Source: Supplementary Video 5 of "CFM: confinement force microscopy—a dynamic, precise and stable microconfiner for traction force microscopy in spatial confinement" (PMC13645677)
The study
The authors build a device that holds live cells between two polyacrylamide gels at an adjustable spacing during imaging, and measure the forces cells exert on the bottom gel. Several cell types are used, including neutrophils differentiated for 4 days from HoxB8 cells (derived from bone marrow of Lifeact-EGFP mice).

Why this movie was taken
It shows neutrophils without confinement, on a single 9 kPa polyacrylamide gel with no top gel (small drawing above the image); other movies show neutrophils between two gels. It probably serves as the unconfined comparison. No drug is mentioned. Single top-view panel. The label gives red as neutrophil actin (Lifeact-GFP, shown in false colour) and green as the nucleus (Hoechst). Per the methods, neutrophils were seeded on fibronectin-coated gel and imaged by spinning-disk microscopy at 37 °C with a 60x objective. The printed clock runs from 00:00 to 06:33 min (read as min:s); the frame interval is not stated. Scale bar 50 µm.

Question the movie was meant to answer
How do neutrophils look and behave over several minutes on a gel when they are not confined?

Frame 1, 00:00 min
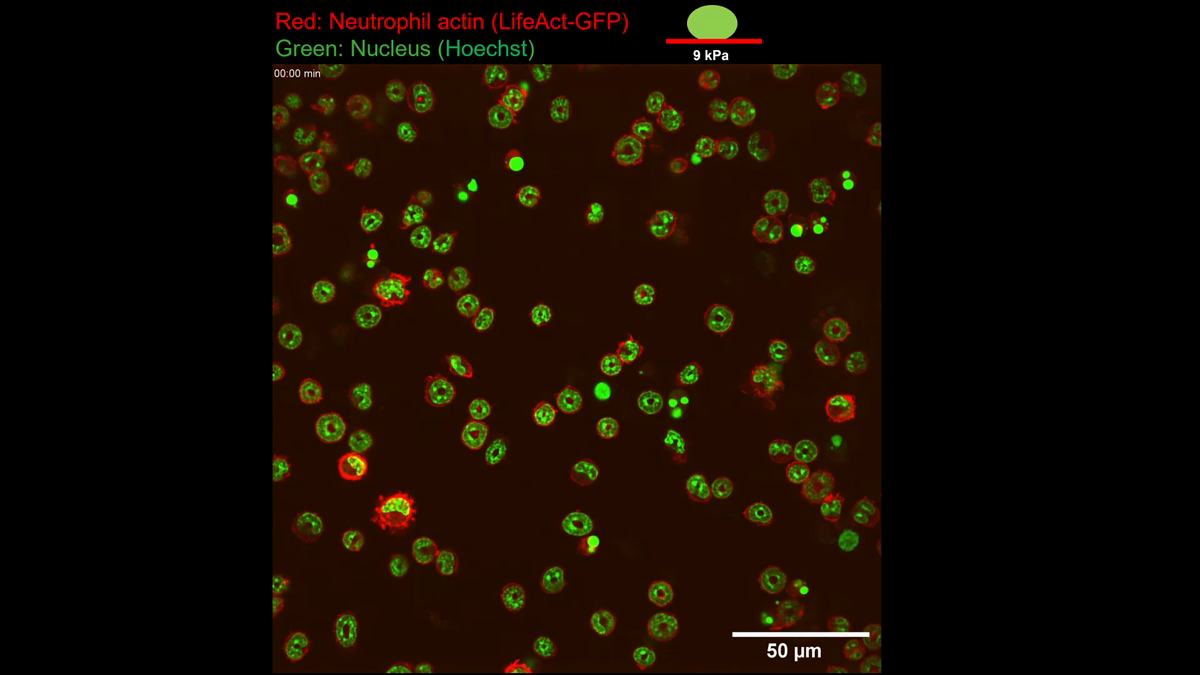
These are mouse neutrophils resting on one fibronectin-coated gel, with nothing pressing from above. Neutrophils normally crawl by polymerising branched actin at the front while myosin contracts the rear, and integrins can grip fibronectin to help. Confinement can partly replace adhesion by giving the cell a second surface to push against, so this movie asks what the cells do without it.

At the start most cells are round, about 10 µm across, with Lifeact confined to a thin, fairly even cortex. That suggests cortical tension is holding them spherical, with little spreading or polarity. A few have broken symmetry, drawing out a pointed end or small protrusions, and a few larger cells carry much more F-actin in ruffled or spiky edges; these are probably activated, or differ in maturity.

Hoechst shows many ring-shaped nuclei, with Lifeact signal from cytoplasm in the central hole, alongside bent and lobed ones. Ring nuclei are typical of the mouse myeloid lineage, and the mixture fits a four-day culture maturing unevenly. The bright spots inside are probably chromocentres, the clustered heterochromatin of mouse cells. Scattered smooth, intensely stained balls, some in groups with little actin around them, look like condensed, fragmented nuclei of apoptotic cells, expected in short-lived neutrophils.

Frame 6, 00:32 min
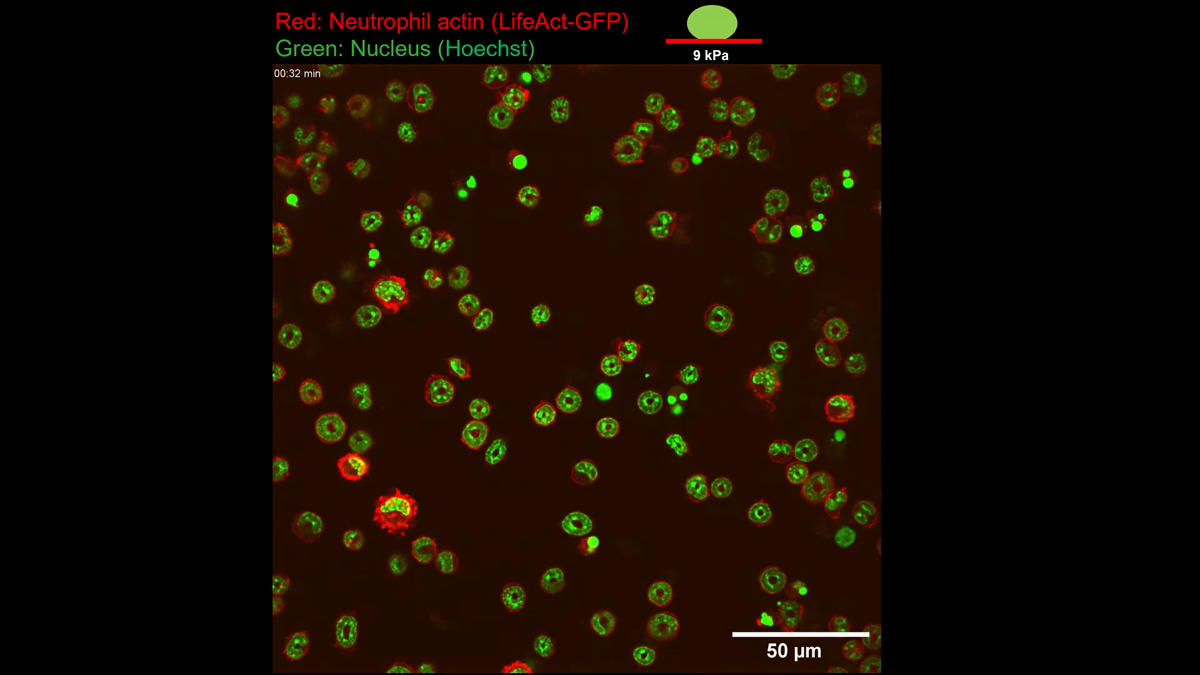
Most of the neutrophils are remodelling their actin in place rather than crawling. Over about half a minute nearly every cell keeps its position and its neighbours, while individual protrusions come and go. One pointed cell, beside a ring-nucleus neighbour, pulls in its tip and becomes rounder with short ruffles. Another loses its tall spike and now protrudes from a different side, while a previously smooth-edged cell puts out a new point. The large actin-rich cell near them redistributes its Lifeact-rich ruffles around its edge.

The clear exception is a ruffling cell with a lobed nucleus, pressed against a large ring-nucleus neighbour: it swings about 3 µm around that stationary neighbour, its nucleus turning with it. It may be pulling on the neighbour's surface as well as on the gel, or pivoting about the contact.

Elsewhere, turnover this fast fits branched-actin bursts that collapse under cortical tension before one front becomes dominant. Those protrusions may gain too little grip on fibronectin to pull the body forward; weak or absent chemoattractant signalling could equally leave the cells unpolarised. A few nuclei change outline along with their cells, as expected of compliant, lobed nuclei, though tilting could look similar. The round cells mostly keep their even cortex.

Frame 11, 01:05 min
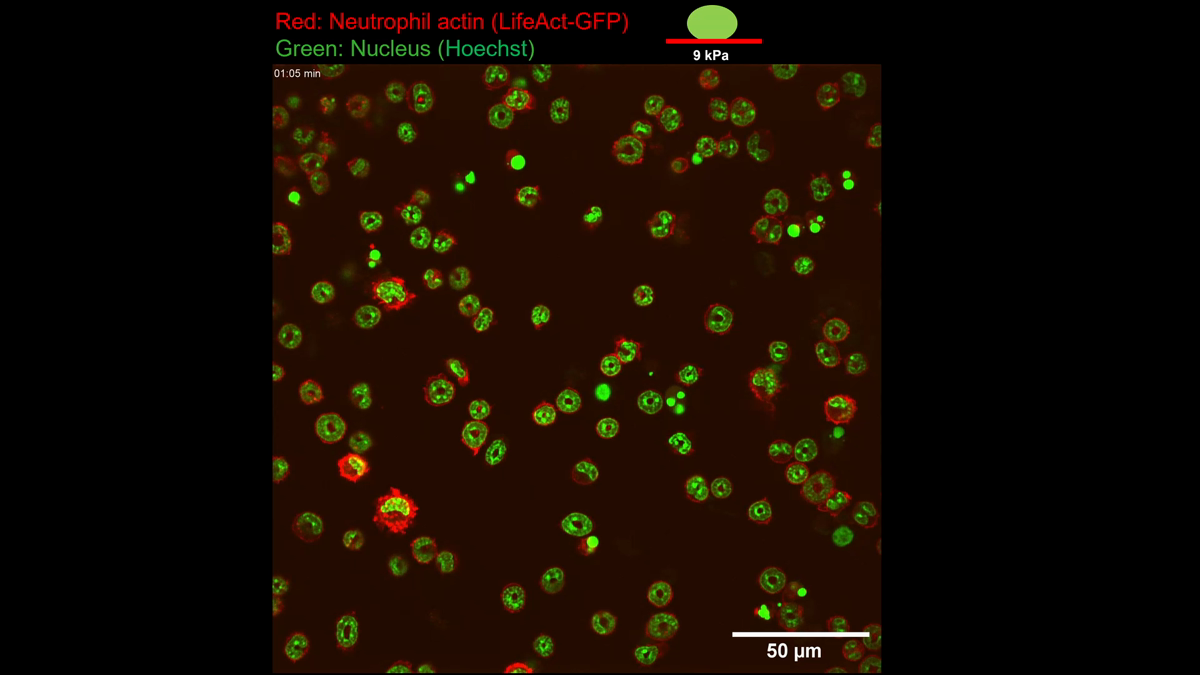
The neutrophils keep breaking symmetry, mostly without turning it into travel. Some cells that were round at the last time point now protrude: a large ring-nucleus cell pushes out one Lifeact-rich point, and a round cell near the lower edge of the field lengthens toward one side. A bean-shaped cell stretches further and gathers actin at one end, a clear front-rear polarity, yet its body shifts by only a fraction of its length. The large ruffled cell withdraws one lobe while its actin extends on a neighbouring side.

A strongly ruffling cell beside a ring-nucleus neighbour does better. Its Lifeact-rich edge faces away from the contact and its nucleus shifts about 1.5 µm, so front and body are at least loosely coupled here. Images half a minute apart cannot show whether each point is pushed out by branched actin or begins as a pressure-driven bleb.

One elongated nucleus becomes a rounded, curved shape as its cell rounds up, by bending or by rolling, and moves about 1.6 µm. The condensed, presumed apoptotic bodies stay intact; one fades beside the ruffling cell, probably by leaving the focal plane.

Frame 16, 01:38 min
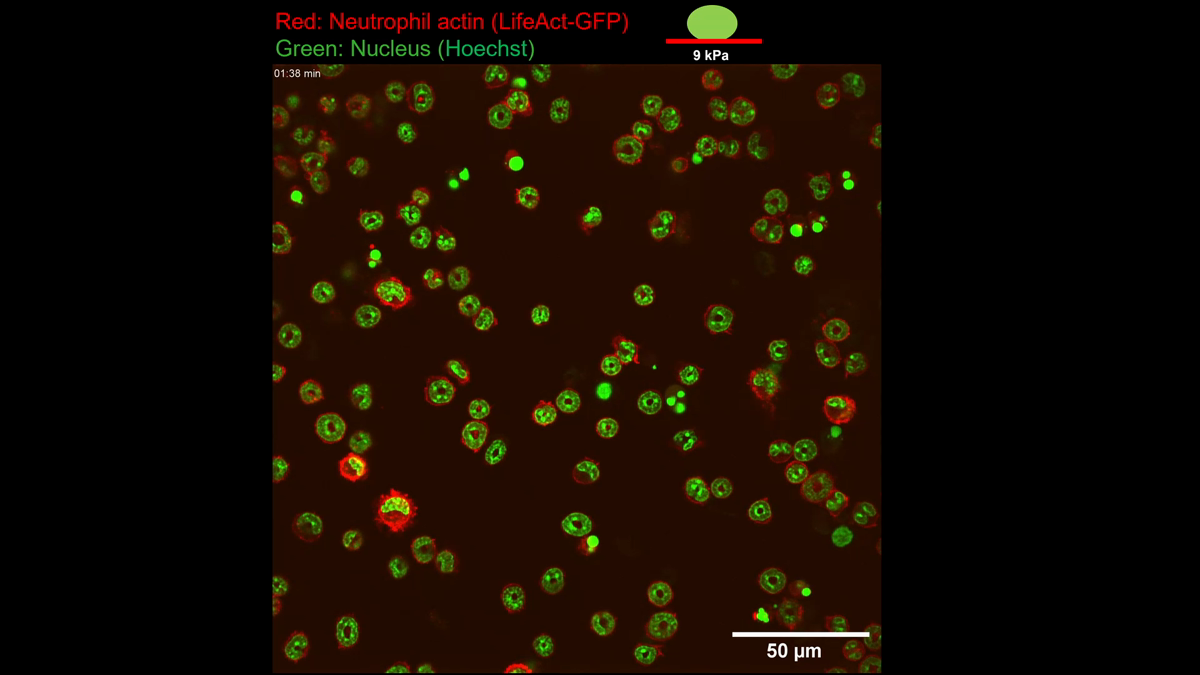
In most active neutrophils budding polarity does not last: fronts that formed earlier collapse while others start elsewhere. The bean-shaped cell shortens and loses much of its Lifeact-rich end, and its large ring-nucleus neighbour nearly withdraws its point. The large ruffled cell pulls in its long spikes and becomes more compact. Meanwhile a cell with a dense, lobed nucleus extends a broader actin-rich protrusion, and another goes from rounded to spindle-shaped, its nucleus elongating with it and its body moving about 2.6 µm. A third cell, still touching its round neighbour, sends out a new spike on its far side.

Switches within about 33 s suggest that in these cells no front wins out over its rivals, perhaps because protrusions lack lasting grip, a guiding chemical signal, or both. Not every front switches, though: the cell ruffling away from a ring-nucleus neighbour still does so, and a large ring-nucleus cell near two condensed bodies keeps the Lifeact-rich cap it had at the last time point.

A pair of condensed, presumed apoptotic bodies shifts about 2.5 µm without visible protrusions, probably passively, so displacements of this size in live cells need not mean crawling either. The body that had faded is bright again, so it had indeed left focus.

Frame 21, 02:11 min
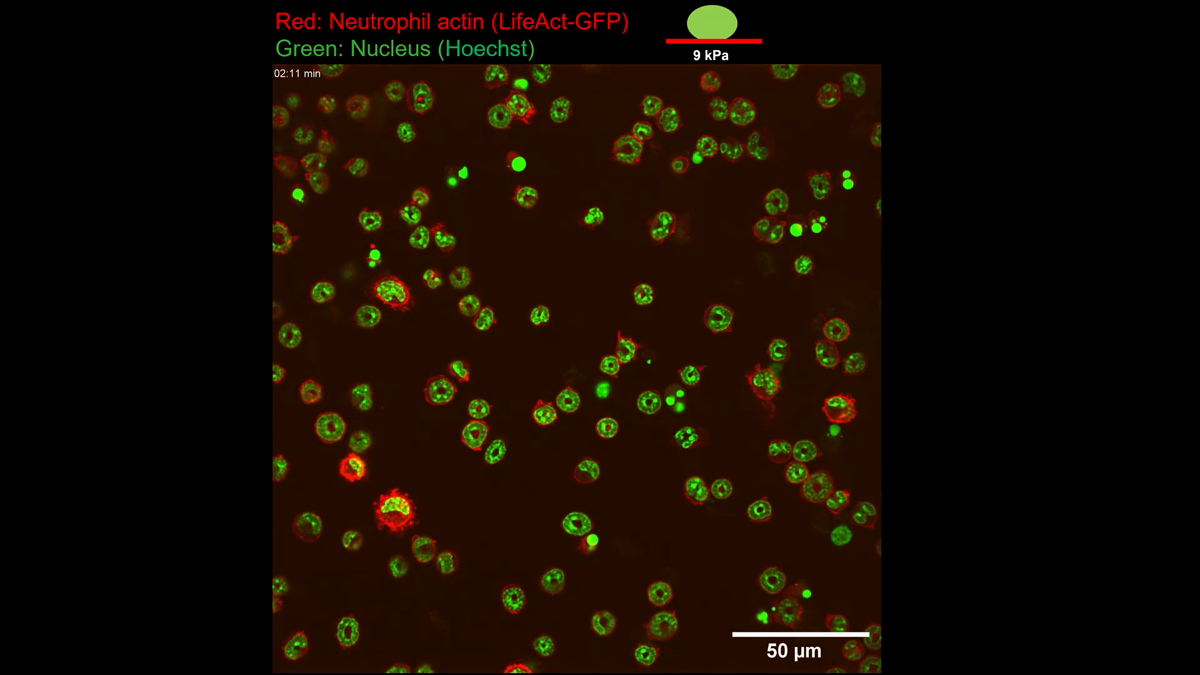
The neutrophils keep starting fronts and losing them, and the protrusions newly formed at the last time point have been replaced or withdrawn. The cell with the dense, lobed nucleus pulls in its broad actin-rich protrusion and rounds up, its nucleus becoming more compact. The spindle-shaped cell also shortens, its nucleus opening into a rounder ring, and keeps a faint lobe on one side. The cell touching a round neighbour swaps its low spike for a tall one on its upper side. Elsewhere, a cell with an almost smooth edge sends out a sharp point, and one in contact with a ring-nucleus cell expands its ruffles away from that contact.

Front lifetimes therefore differ between cells. These come and go within a sampling interval, about half a minute, but others persist: an upper-left cell has carried Lifeact on one side since the start, and the cell ruffling away from its ring-nucleus neighbour enlarges its front on the same free side. Actin assembly can evidently restart at many places on the cortex, probably from local Rac activity that becomes fixed at one pole only in some cells. Weak grip on the gel remains a plausible reason for poor travel, but forces are not shown here. Most round cells stay quiescent, so activity is confined to a responsive, perhaps more mature, subset.

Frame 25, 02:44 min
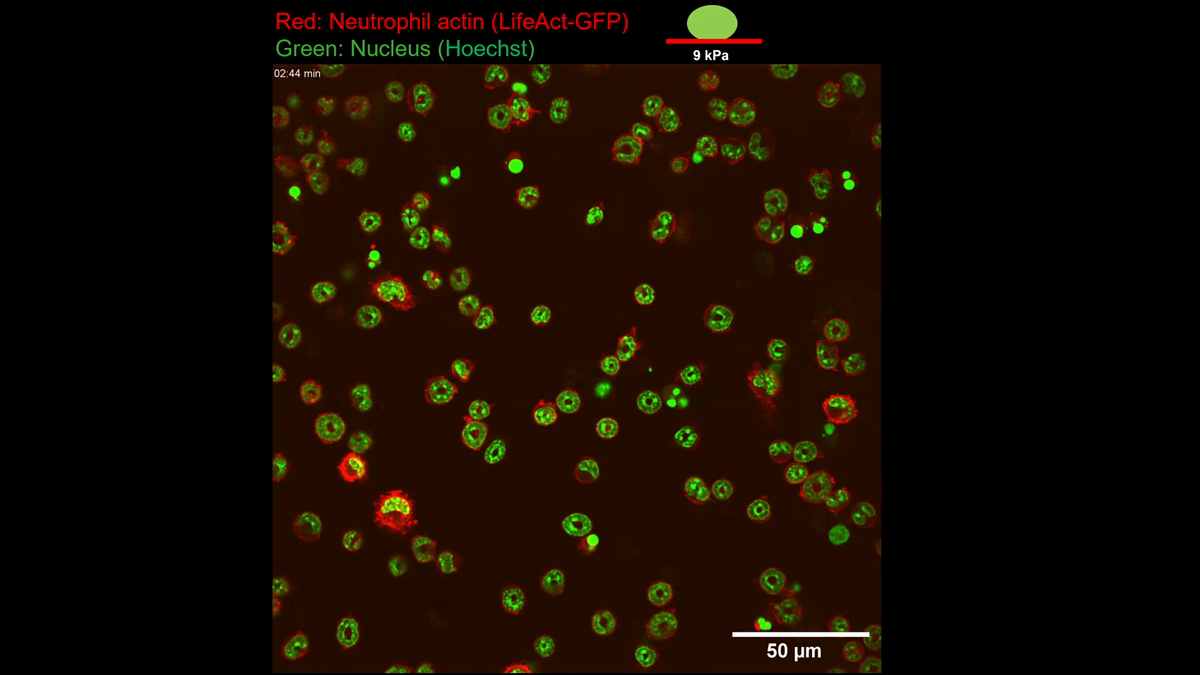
The neutrophils are still restarting their actin fronts, but several keep protruding on the same side. The cell with the tall spike, touching a round neighbour, still points away from it and has stretched that way, its nucleus lengthening with it. The ruffled cell in contact with a ring-nucleus cell narrows its free edge to a point, again away from the contact. The strongly ruffling cell beside another ring-nucleus cell spreads a spiky front on its free side and shifts nearly 2 µm that way, while its neighbour stays put. Contact may thus help bias polarity, perhaps by keeping actin assembly away from the touching side, though three examples prove little.

Others remain changeable: one cell loses its sharp point, and another loses its side lobe and rounds up. A cell in the upper left extends a smooth, Lifeact-filled, nucleus-free lobe from the side where it has carried actin since the start, perhaps a bleb that has rebuilt its actin, or a blunt pseudopod growing from a lasting polarity.

The stretched cell itself barely advances, while some presumed apoptotic bodies shift up to about 3 µm, probably passively.

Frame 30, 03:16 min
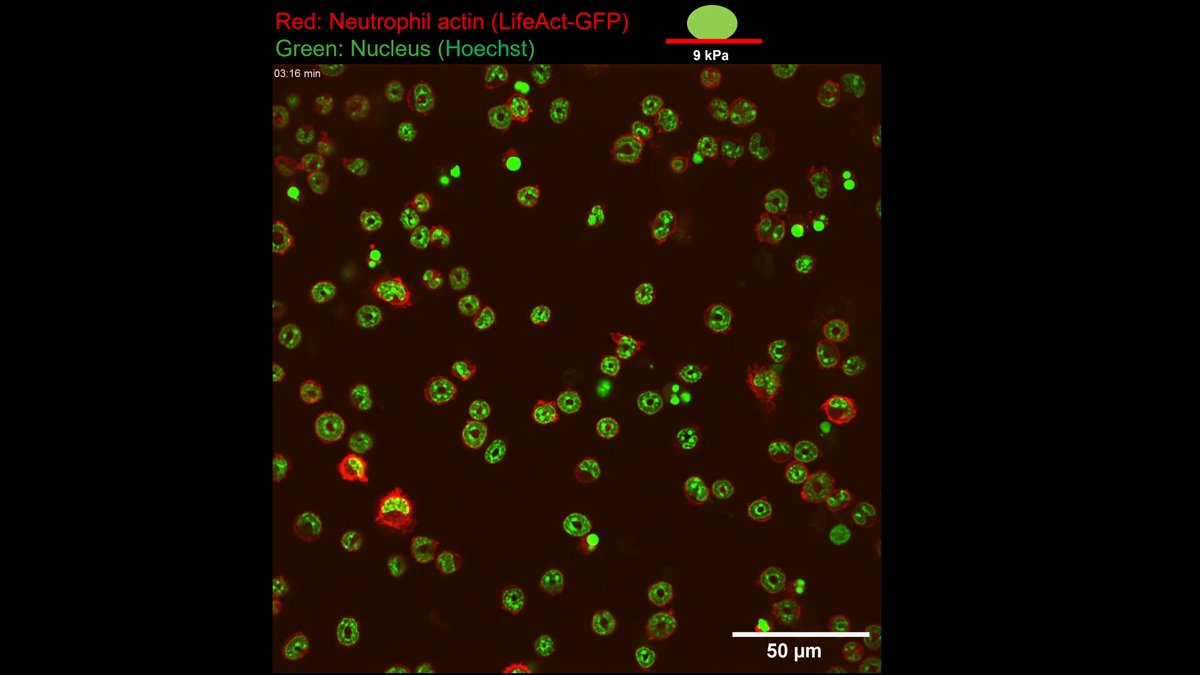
Several neutrophils still fail to settle on one front, and a protrusion that had lasted two time points has now split. The stretched cell touching a round neighbour replaces its single spike with two Lifeact-rich points, one on each free side, while its nucleus widens and the body barely advances. Competing fronts like these fit actin assembly that is not strongly suppressed elsewhere on the cortex; in crawling neutrophils, rising membrane tension normally limits such secondary fronts [PMC4900667]. The ruffled cell against a ring-nucleus neighbour, one of my examples of contact-biased polarity, has lost its point and rounded up, so that idea is now weaker. The third example still holds its actin on the free side.

The smooth, nucleus-free lobe in the upper left also shrinks to a short point; both a bleb and a blunt pseudopod can retract, so its origin stays open. Two strongly Lifeact-positive cells reshape differently: one extends a short lobe, and another trades some of its spikes for a smoother outline with one pointed side. A large ring-nucleus cell near two condensed bodies, by contrast, keeps the Lifeact-rich cap it has carried for about two minutes. Most round cells keep an even cortex, so actin turnover continues with little crawling.

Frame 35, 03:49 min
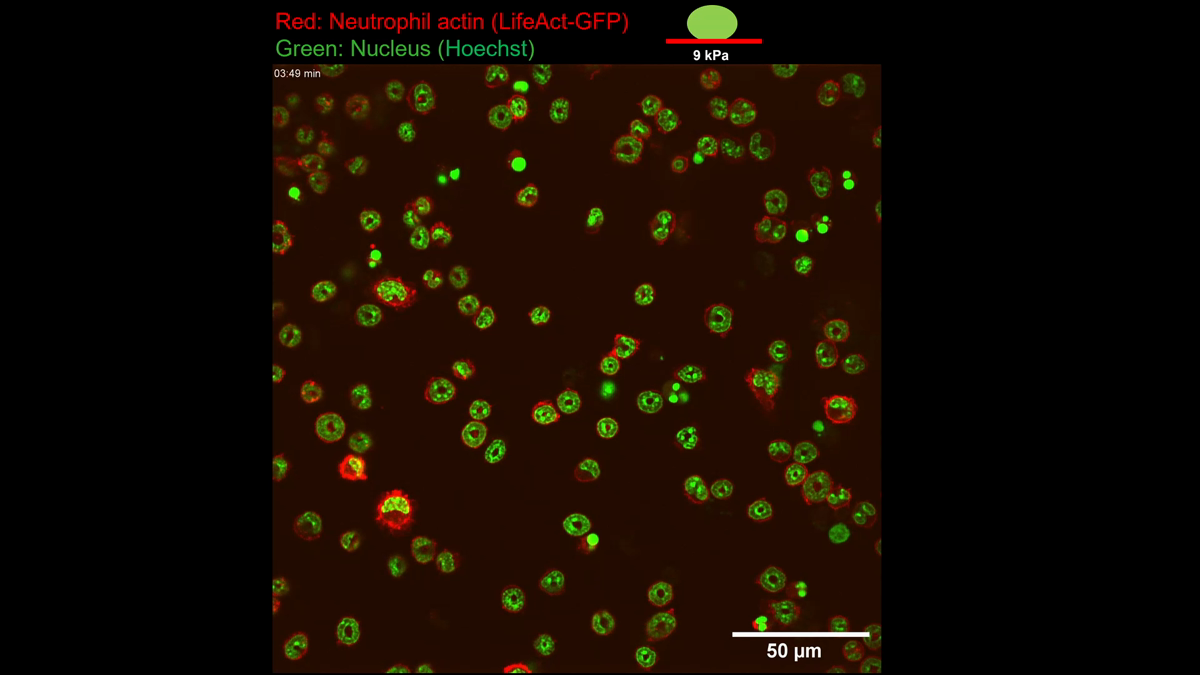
Several neutrophils replace their fronts without gaining ground. The cell that had split its protrusion loses its long point within this 33 s interval and shortens; Lifeact now concentrates on the side touching its round neighbour. It had pointed away from that contact before, so this further weakens my idea that contact sets polarity. The new actin could be a ruffle pushing over the neighbour or cortex gathered as the cell contracts.

Other active cells withdraw: a strongly Lifeact-positive cell shortens its lobe without losing it, the upper-left cell nearly loses its remaining point, and the cell that had ruffled away from its ring-nucleus neighbour pulls in its protrusions to an almost even rim. In these cells cortical tension is probably winning over local actin assembly. This is not a field-wide retreat, because others protrude: the large ruffled cell spreads a frilled edge on one side, a round ring-nucleus cell grows a small point, and the Lifeact-rich cap near two condensed bodies persists.

Presumed apoptotic bodies shift up to about 2.5 µm, some in opposite directions, so stage drift alone cannot explain it; they are probably loosely held and jostled.

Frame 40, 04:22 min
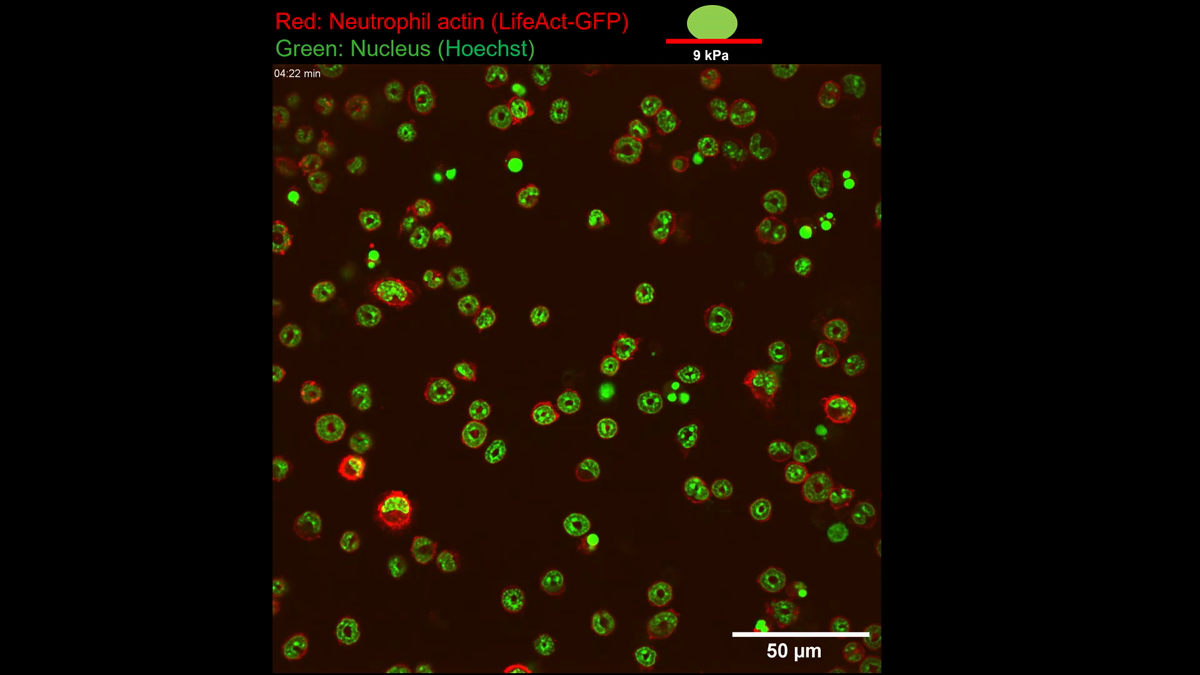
Some neutrophils build new fronts where they had just withdrawn, while others become smoother, so the field as a whole shows no swing toward protrusion. The cell that had rounded to an even rim beside its ring-nucleus neighbour rebuilds a broad Lifeact-rich front on its free side, the side it used before; its polarity thus outlasted a collapse of the protrusion, as if a memory of the front, or the contact itself, survives. A round cell with a lobed nucleus extends a faint, nucleus-free lobe. In a small cluster, another draws out a thin tail-like process while its nuclear profile stays small, through deformation or tilt. An elongated cell becomes more compact with a sideways point, its nucleus reshaping or rolling with it.

The cell that had gathered actin against its round neighbour now spreads it around its edge in short spikes, so that enrichment was brief and gives no support to contact-set polarity. A strongly Lifeact-positive cell has lost its short lobe, and the large one with a kidney-shaped nucleus smooths its outline.

Retraction therefore does not exhaust the actin machinery: protrusion can restart within 33 s, in some cells at new places and in others at the old front.

